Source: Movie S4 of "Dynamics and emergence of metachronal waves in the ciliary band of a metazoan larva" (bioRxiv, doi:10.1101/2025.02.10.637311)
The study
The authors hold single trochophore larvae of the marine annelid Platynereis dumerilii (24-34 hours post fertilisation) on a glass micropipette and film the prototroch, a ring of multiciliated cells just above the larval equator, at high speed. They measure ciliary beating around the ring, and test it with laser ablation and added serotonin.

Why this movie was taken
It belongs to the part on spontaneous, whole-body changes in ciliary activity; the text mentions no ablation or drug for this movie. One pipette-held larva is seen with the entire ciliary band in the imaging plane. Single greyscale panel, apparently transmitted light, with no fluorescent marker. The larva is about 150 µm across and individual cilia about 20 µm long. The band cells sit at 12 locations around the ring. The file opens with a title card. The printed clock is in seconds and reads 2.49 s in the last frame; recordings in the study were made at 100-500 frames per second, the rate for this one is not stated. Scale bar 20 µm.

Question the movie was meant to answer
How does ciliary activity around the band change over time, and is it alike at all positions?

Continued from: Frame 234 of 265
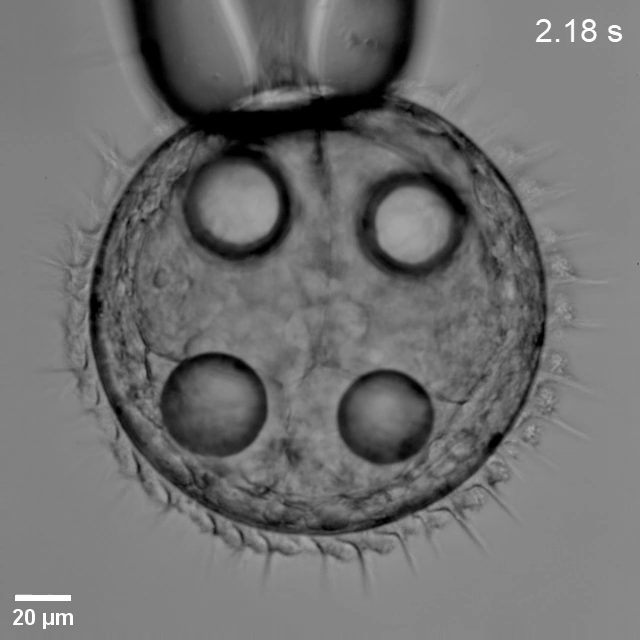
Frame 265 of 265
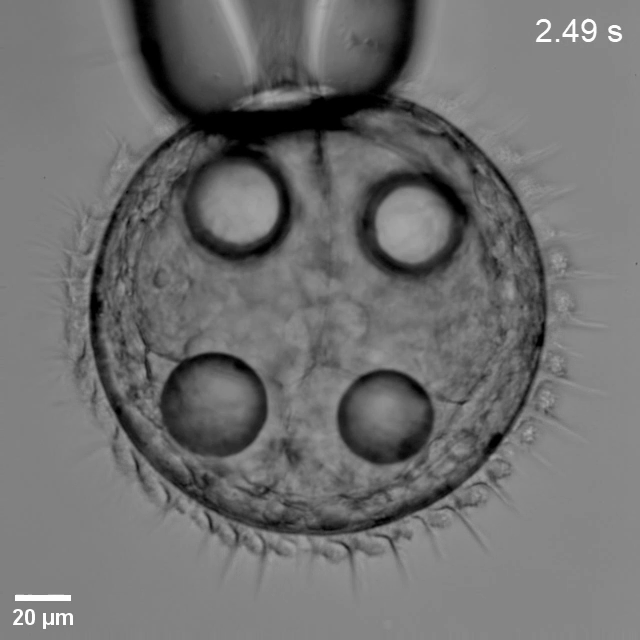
The larva's band ends the recording still beating, at close to its post-restart pace. On the orderly flank, outstretched tufts and curled clumps return by 2.49 s to almost the arrangement they had at 2.18 s, which fits about three cycles in 0.31 s. Most cells beat at 9-10 per second, each slightly below its rate before the arrest.

Phase order still differs by position. Along the orderly flank the repeat is about 13-20 µm, but opposite the pipette an interval of about 30 µm holds mainly curled cilia. It again straddles a cell border, so it is a mismatch between two cells, each of which carries a regular wave of its own. The opposite flank keeps its low, fine fringe.

Over the whole recording, then, the cells stall together, probably on a shared neural signal, but restart at different times. Each regains its own clockwise wave within a few strokes, speeding up from 7-8 beats per second, while neighbouring cells stay only loosely matched, as they were at the start. Only one arrest is seen, and its trigger remains unobserved.

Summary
The prototroch's multiciliated cells drive the larva with dynein-powered strokes, phase-lagged between neighbouring cilia to form a metachronal wave. When recording began the larva was beating at mostly 9-11 strokes per second, with waves travelling clockwise (as viewed) at about 130-150 µm/s. The waves stalled around the visible ring at about 0.47 s, within roughly 0.02 s. The cilia then folded, and by about 0.63 s lay packed against the body as a striated, scalloped rim. In earlier work, cholinergic ciliomotor neurons triggered such arrests, and cilia stayed closed while calcium was rising (PMC5531833); that is the likely cause here, though neither is visible.

Arrest lasted only tenths of a second. Cilia stirred at cell borders from about 0.74 s, and from 0.89 s cells reopened at different times, a bend crossing each in the same clockwise direction. The last cells finished opening at about 1.5 s. Each cell's first strokes were slow, 7-8 per second where measured, and most cells settled at 9-10, slightly below their earlier rates. Wave order returned within a cell in a few strokes; between cells it stayed loose, as it had been before the arrest.

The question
Activity switches from beating to arrest and back. Stopping is nearly alike at all visible positions: frame 68 shows the band collapsing and frame 101 the closed rim. Restarting is not alike: frames 101-162 show cells opening at different times. The flank with the most orderly wave lags, its borders releasing one after another toward the pipette, and one cell on the other flank opens slowly. Beat rate also differs from cell to cell, before and after. The other flank looks low and irregular (frames 16, 234, 265), although slight tilt may contribute.

The movie answers partly. It clearly shows one stop and one staggered restart, but one event in one larva says nothing about frequency, the pipette hides part of the ring, and the shared signal is inferred.

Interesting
1. Restart begins at cell borders, and a bend then opens each cell clockwise at roughly 100 µm/s (frames 101-142). Moving cilia may help free the next, but in two cells a second site opens ahead of the bend, and on the lagging flank successive borders release against the wave direction. Mechanical release is therefore unlikely to be the whole cause. Calcium imaging alongside high-speed filming, or raised viscosity, could separate falling calcium from mechanical release.

2. Wide intervals between tufts open and fill at the cell borders. Filling and reopening every 0.05 s (frames 142-168) is the half-beat of the cilia themselves; the slower change comes from neighbouring cells beating at rates up to about one stroke per second apart. The same steps appear before the arrest, and in another larva of this study that shows no arrest. Coupling therefore seems stronger within cells than between them. I am fairly confident of this; membrane labelling with phase maps over many beats would test it.

3. The less regular flank looks similar before the arrest and over a second after restart, although it includes some of the first cilia to stir. Late release cannot explain it; a lasting local difference in beating might. Confidence is low because tilt could mimic it. Rotating the same larva in the pipette, with focal stacks, would show whether the difference follows particular cells.

